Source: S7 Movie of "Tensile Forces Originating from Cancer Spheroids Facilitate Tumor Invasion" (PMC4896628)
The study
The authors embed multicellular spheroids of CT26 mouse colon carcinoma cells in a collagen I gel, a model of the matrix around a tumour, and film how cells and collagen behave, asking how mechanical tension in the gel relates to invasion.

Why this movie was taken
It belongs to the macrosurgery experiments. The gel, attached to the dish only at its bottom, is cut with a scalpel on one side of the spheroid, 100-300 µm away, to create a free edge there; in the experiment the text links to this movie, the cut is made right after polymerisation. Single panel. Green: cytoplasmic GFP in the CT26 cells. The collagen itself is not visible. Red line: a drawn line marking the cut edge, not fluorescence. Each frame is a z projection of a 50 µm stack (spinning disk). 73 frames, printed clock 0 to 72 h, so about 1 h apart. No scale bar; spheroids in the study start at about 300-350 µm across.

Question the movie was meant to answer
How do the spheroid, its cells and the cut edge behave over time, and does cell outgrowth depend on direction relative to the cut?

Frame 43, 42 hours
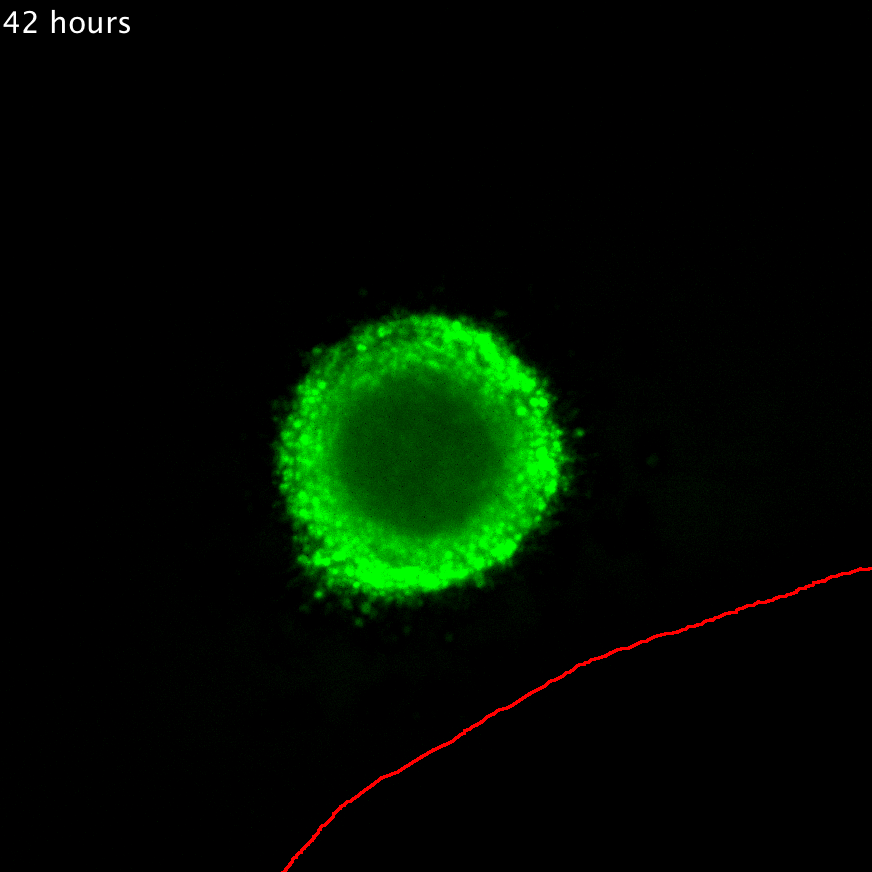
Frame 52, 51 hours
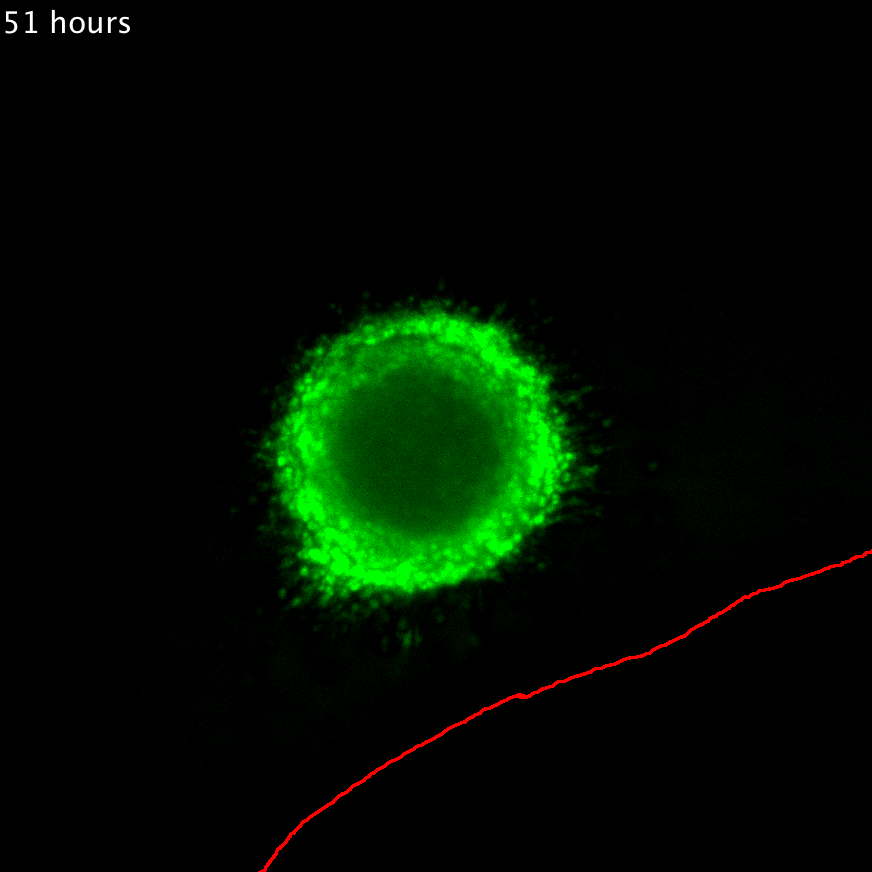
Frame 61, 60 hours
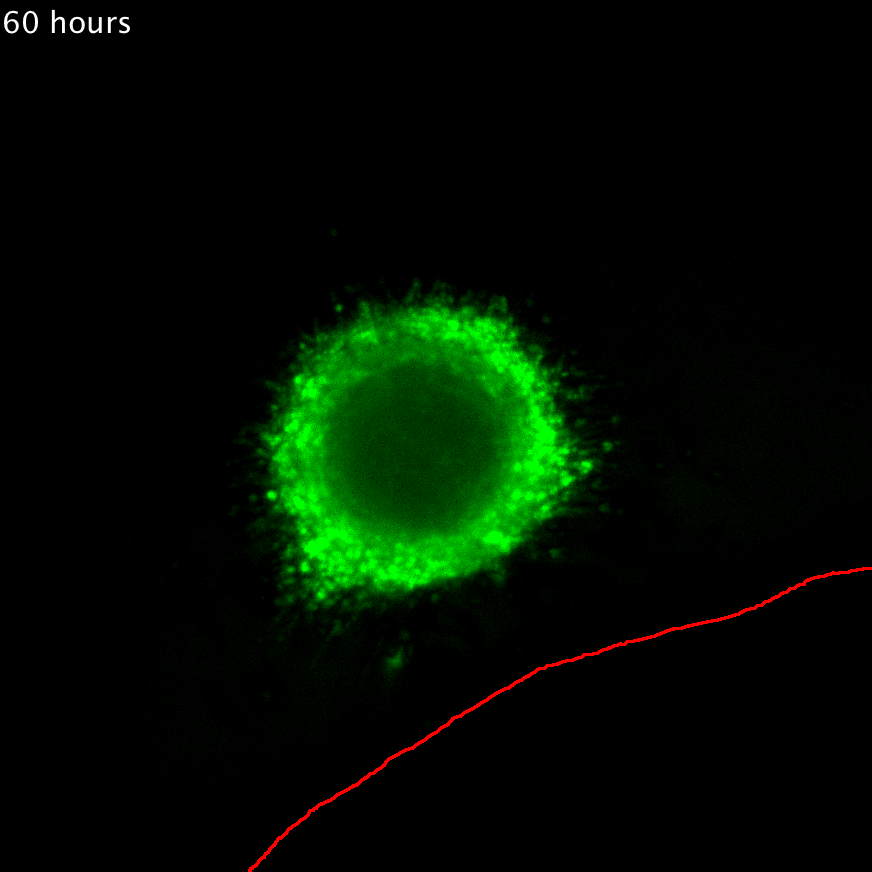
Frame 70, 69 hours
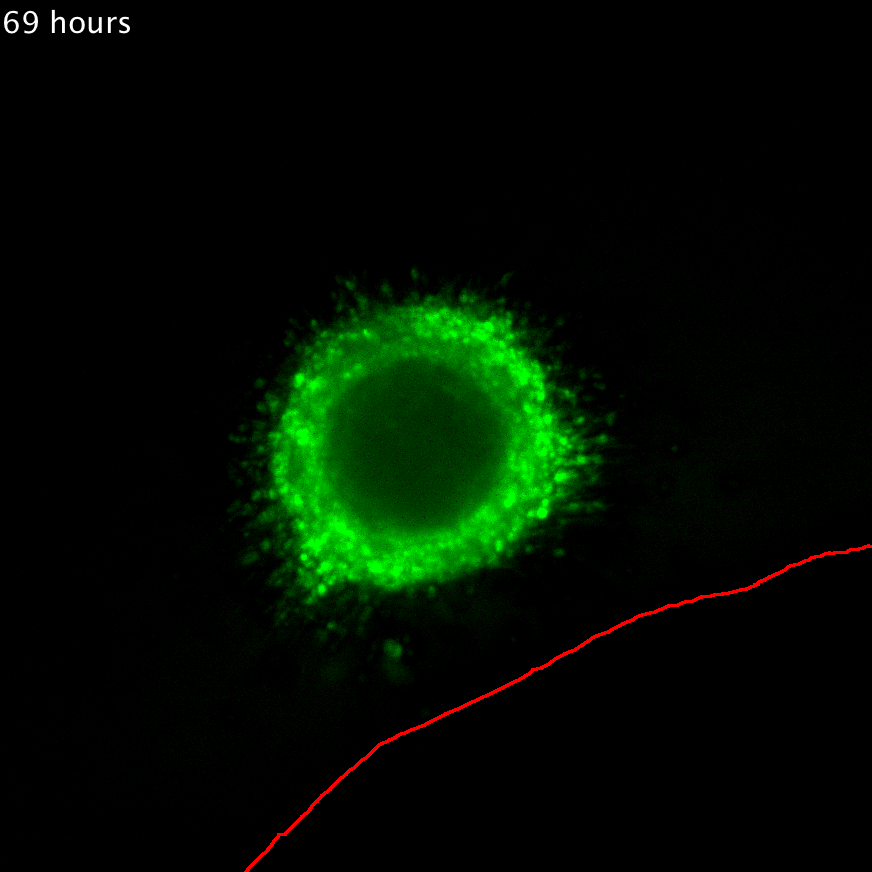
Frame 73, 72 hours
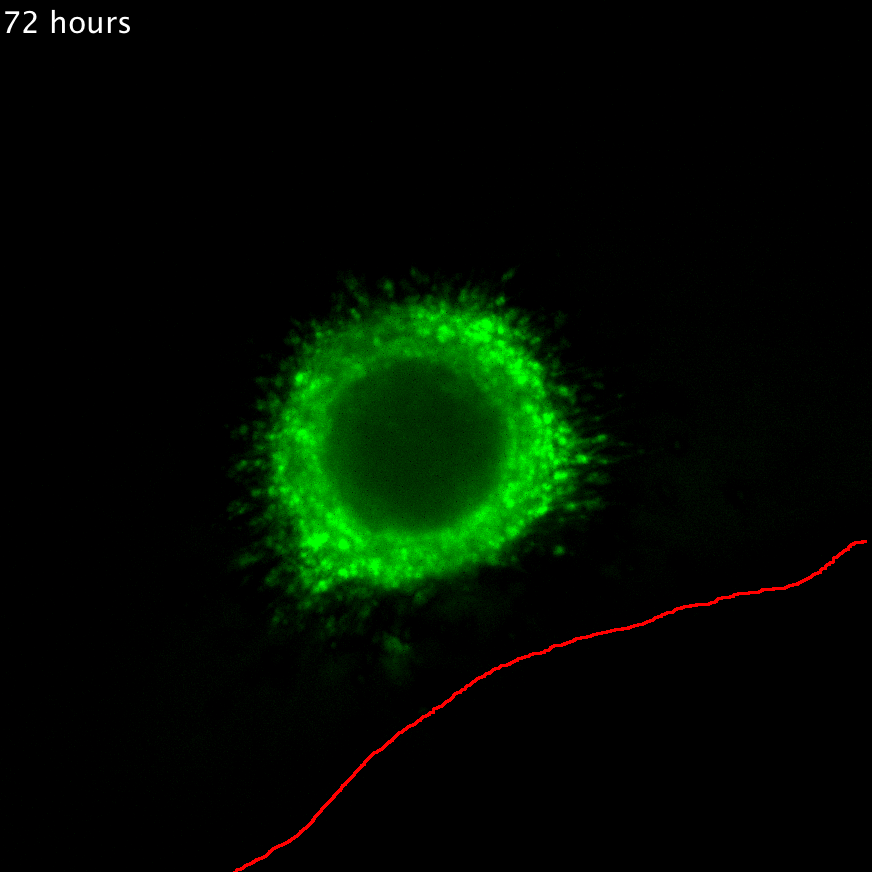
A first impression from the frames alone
The cut-facing border flattens into a straight face almost parallel to the free edge, with outgrowth concentrated at its two ends. Seen: a nearly circular spheroid becomes teardrop-like or angular. From about 50 h the face toward the cut is smooth and straight, runs at nearly the same angle as the cut line, and bears few bright strands, while bright cells crowd the shoulder at each end. The far side is intermediate. Established: cells invade more easily along taut, aligned collagen than across it, and a free boundary carries no tension perpendicular to itself. Inference: cells may read the geometry of the boundary and concentrate where tension turns from radial to edge-parallel, so a cut would redirect outgrowth to corners as well as reduce it on one side. Local differences in cohesion could give the same shape in a single spheroid.

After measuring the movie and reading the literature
Tumour cells bulge beside, not toward, the cut
In one filmed tumour-cell ball, the side facing a cut in the gel stopped growing outward while cells pushed out at two shoulders about 60 degrees to either side of it, a double peak that the source paper already plots and describes.

The cause cannot be tested in this movie: there is one cut spheroid, no stress map and no fibre image. What can be tested is the shape.

A spheroid in an intact gel sheds cells all round. Here, with the gel cut on one side, the first reader saw the cut-facing border become straight and parallel to the edge, with cells crowding its two ends.

The pixels support most of this. Measured from the dark core, the two highest points of the border lie 40-80° to either side of the cut normal in 31 of 31 frames from 43 to 73, at three thresholds; with another centre the strictest threshold gives 15 of 31. The shoulders gain about 18-19 px between frames 41 and 73, while the face stays near 140 px from the core. Outgrowth shows the same double peak, and the chord joining the shoulders is within 6° of the cut line. Two uncut spheroids score at most 0.09 for this shape, against 0.16-0.18 here late in the movie, but only one of them is filmed to 72 h.

Several results go against the wording. The face is flatter but still convex, and straighter arcs exist on the flanks. It looks flat because its middle stalls while its flanks advance. The whole spheroid meanwhile moves away from the cut. Shoulders are unequal, there is a third bulge, and the growth is only moderately symmetric about the cut normal. At frame 43 the score barely exceeds the uncut range. The onset time depends on the method. Blurred cells lie before the face, perhaps partly outside the stack.

The likeliest explanation, inferred, is the authors': a free edge cannot hold tension along its normal, so outgrowth stalls there and continues elsewhere. The reader's version, cells sensing where tension turns along the boundary, fits equally well and is untested.

The source paper already reports the main finding. Its text describes an increase 'at the edges of the cut area' becoming two peaks at 72 h. Fig 5B plots them near 115° and 245°, Fig 5A shows what appears to be this spheroid with a notch in its unwound image, and S6 Fig shows a weaker case. PMC8887745, on radial against tangential fibres, agrees in principle.

What is left is small: border curvature and orientation in one spheroid, and peaks near 60° although the paper speaks of sides perpendicular to the cut. S6 Fig gives smaller angles, so that value may not be general.

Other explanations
Not mutually exclusive.
1. Cells follow boundary geometry and gather where tension turns from radial to edge-parallel (the first reader's version). For: peaks near ±60°. Against: nothing measured here separates it from the best explanation; no fibre or stress data. About 0.15, as a refinement.
2. Chance or local cohesion in one spheroid. For: unequal shoulders, a third bulge, moderate mirror symmetry. Against: shoulder position fits the cut normal in 31 of 31 late frames, though that is one spheroid; late score about twice the highest uncut value; the paper's own curve. About 0.1-0.15.
3. Focus or projection: cut-side cells have left the 50 µm stack. For: defocused streaks and a clump. Against: the core border itself stalls there. Probably adds to the strand deficit; about 0.1 as main cause. Untested, as no z data exist.
4. Medium or oxygen supply from the cut. For: the cut changes exposure on that side. Against: would more likely favour growth there (inference). About 0.05; untested.

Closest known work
PMC4896628 (source; passages and figures opened) is the nearest: same spheroid, same two peaks, same cut-side deficit. Left as new: only the border's curvature and orientation, and the explicit 60° angle, in 1 spheroid.
PMC8887745 (passages opened): spheroid invasion strongly favours radial over tangential collagen; same principle, but fibres aligned by flow and no free edge.
PMC13308101 (passages opened): cites the group's earlier finding that spheroids near a stiff boundary invade toward it; the complementary case. That earlier paper was not opened.
PMC4791242 and PMC7192581 (search abstracts only): spheroids contract collagen; no cut mentioned.

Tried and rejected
A truly straight face: rejected, it stays convex. Local straightness as a marker of the cut side: rejected, flatter arcs lie on the flanks. Chord of a window centred on the cut normal: dropped as biased toward parallelism; independently found peaks were used instead. A firm onset by frame 25, claimed in my first draft: withdrawn, since two shoulders appear in at most 1 of 14 frames 19-32 and in frames 33-42 only with the core as centre. 'Only 3% of directions score as high': not used as a significance test, as neighbouring directions are correlated and n = 1. 'Face stands still': narrowed to relative to the core, since the whole spheroid moves away from the cut. Uncut S2 and S3: no comparable pattern, but with different magnification, contrast and, for S2, only 24 h.

